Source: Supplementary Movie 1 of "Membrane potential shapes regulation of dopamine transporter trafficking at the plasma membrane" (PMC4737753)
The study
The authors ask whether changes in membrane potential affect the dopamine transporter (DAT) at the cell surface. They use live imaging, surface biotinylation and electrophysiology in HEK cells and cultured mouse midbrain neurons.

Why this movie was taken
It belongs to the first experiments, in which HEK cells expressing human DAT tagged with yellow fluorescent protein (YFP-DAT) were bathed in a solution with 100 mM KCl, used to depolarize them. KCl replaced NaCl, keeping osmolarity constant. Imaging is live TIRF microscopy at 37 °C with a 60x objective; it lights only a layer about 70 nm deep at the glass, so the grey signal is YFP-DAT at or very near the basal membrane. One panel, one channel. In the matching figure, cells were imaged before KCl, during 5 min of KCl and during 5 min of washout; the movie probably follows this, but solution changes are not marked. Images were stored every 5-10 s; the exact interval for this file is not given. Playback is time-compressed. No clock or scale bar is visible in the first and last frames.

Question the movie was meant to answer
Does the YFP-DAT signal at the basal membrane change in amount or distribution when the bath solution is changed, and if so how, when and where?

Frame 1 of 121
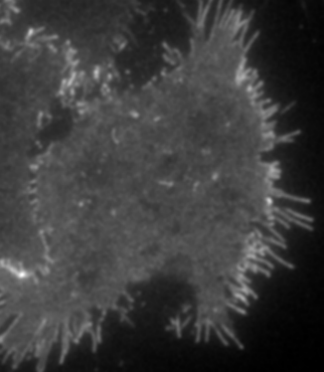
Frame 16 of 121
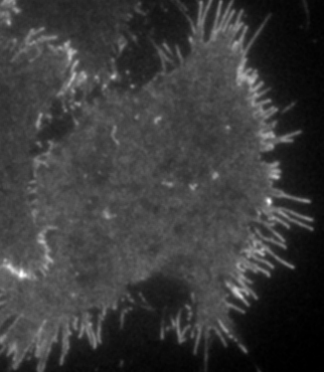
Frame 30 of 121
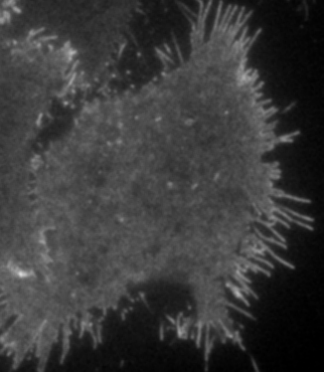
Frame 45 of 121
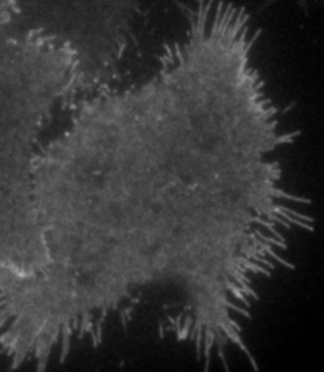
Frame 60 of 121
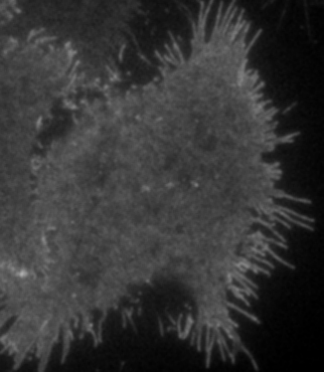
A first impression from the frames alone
Sheet loss nearly stops in the middle phase and is fastest after the reversal. Measured in the notes: the sheet fades about 0.35% per frame at first, rises 4-5% at frames 23-25, changes under 2% from frame 60 to 75, then falls about 0.6% per frame to the end. Bleaching under constant light should slow smoothly, so a gain probably offsets it in the middle and an extra loss adds to it later. If the middle is KCl, the flat sheet is not visibly depleted during depolarization, although depolarization-driven removal would predict that. Guesses: DAT supplied from filopodia, closer apposition to glass and later lifting, or delayed endocytosis.

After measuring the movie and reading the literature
Flat membrane brightens instead of losing transporter signal
In one field of three cells, when potassium presumably arrives, the flat membrane does not dim but brightens by about 4-6% (hardly at the centre of the main cell) and then fades slowly, while bright edges of two of the three cells dim and later recover; the cause is untested.

The test that would settle the cause cannot be run: there is no lamp reference, membrane dye or vehicle movie, and solution changes are unmarked. What follows is one field with three cells.

The curve is real. The flat basal membrane of the main cell fades 0.41% per frame, steps up at frames 23-26, fades 0.17 then 0.11% per frame, and from frame 80 fades 0.53%. The step beats every placebo step elsewhere in the movie in 3 of 3 cells, though by small margins, and the raw rise at the main cell's centre is only 0.7% against 4-6% elsewhere. The slow fade at frames 26-59 occurs in 2 of 3 cells. Drift is small and filopodium widths show no blur to match. Bleaching cannot raise signal.

The last clause is weaker than it sounds. In percent, late loss exceeds baseline in 3 of 3 cells; in grey units it equals baseline in two and is clearly faster only in the left cell. The sheet shows no sharp drop at frame 80. Extra late loss is not required.

Edges behave differently. By frames 70-76, six of seven edge regions are 12-27% down, and five recover beyond placebo at frame 80, all on the main or left cell; the upper cell's edge is unchanged. It is tempting to say DAT flows from edge to sheet. The gain is slower and larger near the margin, but once baseline bleaching is removed the periphery does not pay for the sheet's gain at onset, nor the sheet for the periphery's gain at reversal. The interior also rises no later than the margin. I therefore favour a cell-wide optical or fluorophore gain, such as closer contact with glass or YFP brightening, beside a separate edge loss. This is inference.

The paper reports loss and return of puncta and bright regions, and Fig 1b shows this very field. Its legend also claims loss on the basal surface, which the flat sheet here does not show. HEK KCl intensity is not plotted. Biotinylation, JHC uptake and voltage clamp all indicate DAT removal, so the brightening should not be read as more DAT. Supp Fig 2 looks dimmer in KCl by eye, and the neuron KCl movie shows flat soma falling: 0 of 2 other movies repeat it.

Amphetamine is known to lower DAT in filopodia relative to flat membrane. What is left as new is a small sheet brightening in one field, of uncertain cause.

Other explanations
1. DAT supplied laterally from filopodia, as a main contributor: ~15%. For: gain larger and slower 16-42 px from the margin than deeper. Against: at onset the periphery loses nothing beyond the bleach trend (excess +18 to +110 while sheet gains +121 to +213, for three partitions); at reversal the sheet has no excess loss (-7 to +34) while the periphery gains +71 to +140. The balance I first saw at frames 78-88 holds only if bleaching is far slower than baseline. DAT outside the evanescent layer is unseen.
2. Lamp, exposure or display change: ~8%. Against: Methods state constant laser/exposure; gain non-uniform, main right filopodia and left ridge fall through it. Not formally excluded.
3. Focus or incidence-angle shift: ~5%; widths argue against focus, angle untested.
4. Delayed endocytosis or extra loss after reversal: ~5%; grey-unit slope equals baseline in 2 of 3 cells.
5. Bleaching alone: <3%; cannot step upward.
6. Chloride quenching of YFP: wrong sign if K+ loads Cl-; the HEK evidence uses a sensitized YFP, engineered channels and iodide, with no quench without iodide, so it says little here.
Remaining ~5% unassigned.

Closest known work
Nearest opened: PMC5511133 (passages): in HEK293 cells amphetamine lowers the filopodia/flat-membrane ratio of YFP-DAT, and outward-facing conformation favours filopodia. Same: DAT leaves filopodia relative to flat membrane. Different: 30 min amphetamine, confocal, no depolarization, no sheet time course.
PMC4737753 (source, opened): same field; edge and puncta loss and return reported.
PMC6875656 (opened, passages): K+-evoked quenching of a halide-sensitive YFP, needing iodide; limited relevance.
PMC5622129 (opened, keyword passages): DAT nanodomains; passages returned had no depolarized sheet intensity.
PMC2794868 and PMC9719557: abstracts only, not opened.
Left as new: the step, plateau and later fade of the flat sheet in this field, opposite in sign to the movie legend; not found in the passages and searches made, which were limited.

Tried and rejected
Near-balanced exchange at frames 78-88 as evidence for redistribution: withdrawn after the bleach-corrected balance. Chloride as a clear wrong-sign rival: weakened, iodide was needed. Brightness dependence as apposition test: no stronger than controls. Bare-glass specks as lamp reference: dim or moving, unusable. Noise scaling as rescaling test: only about 2 sigma. Frame 1 excluded (differs from frame 2). Neuron movies: not like-for-like.

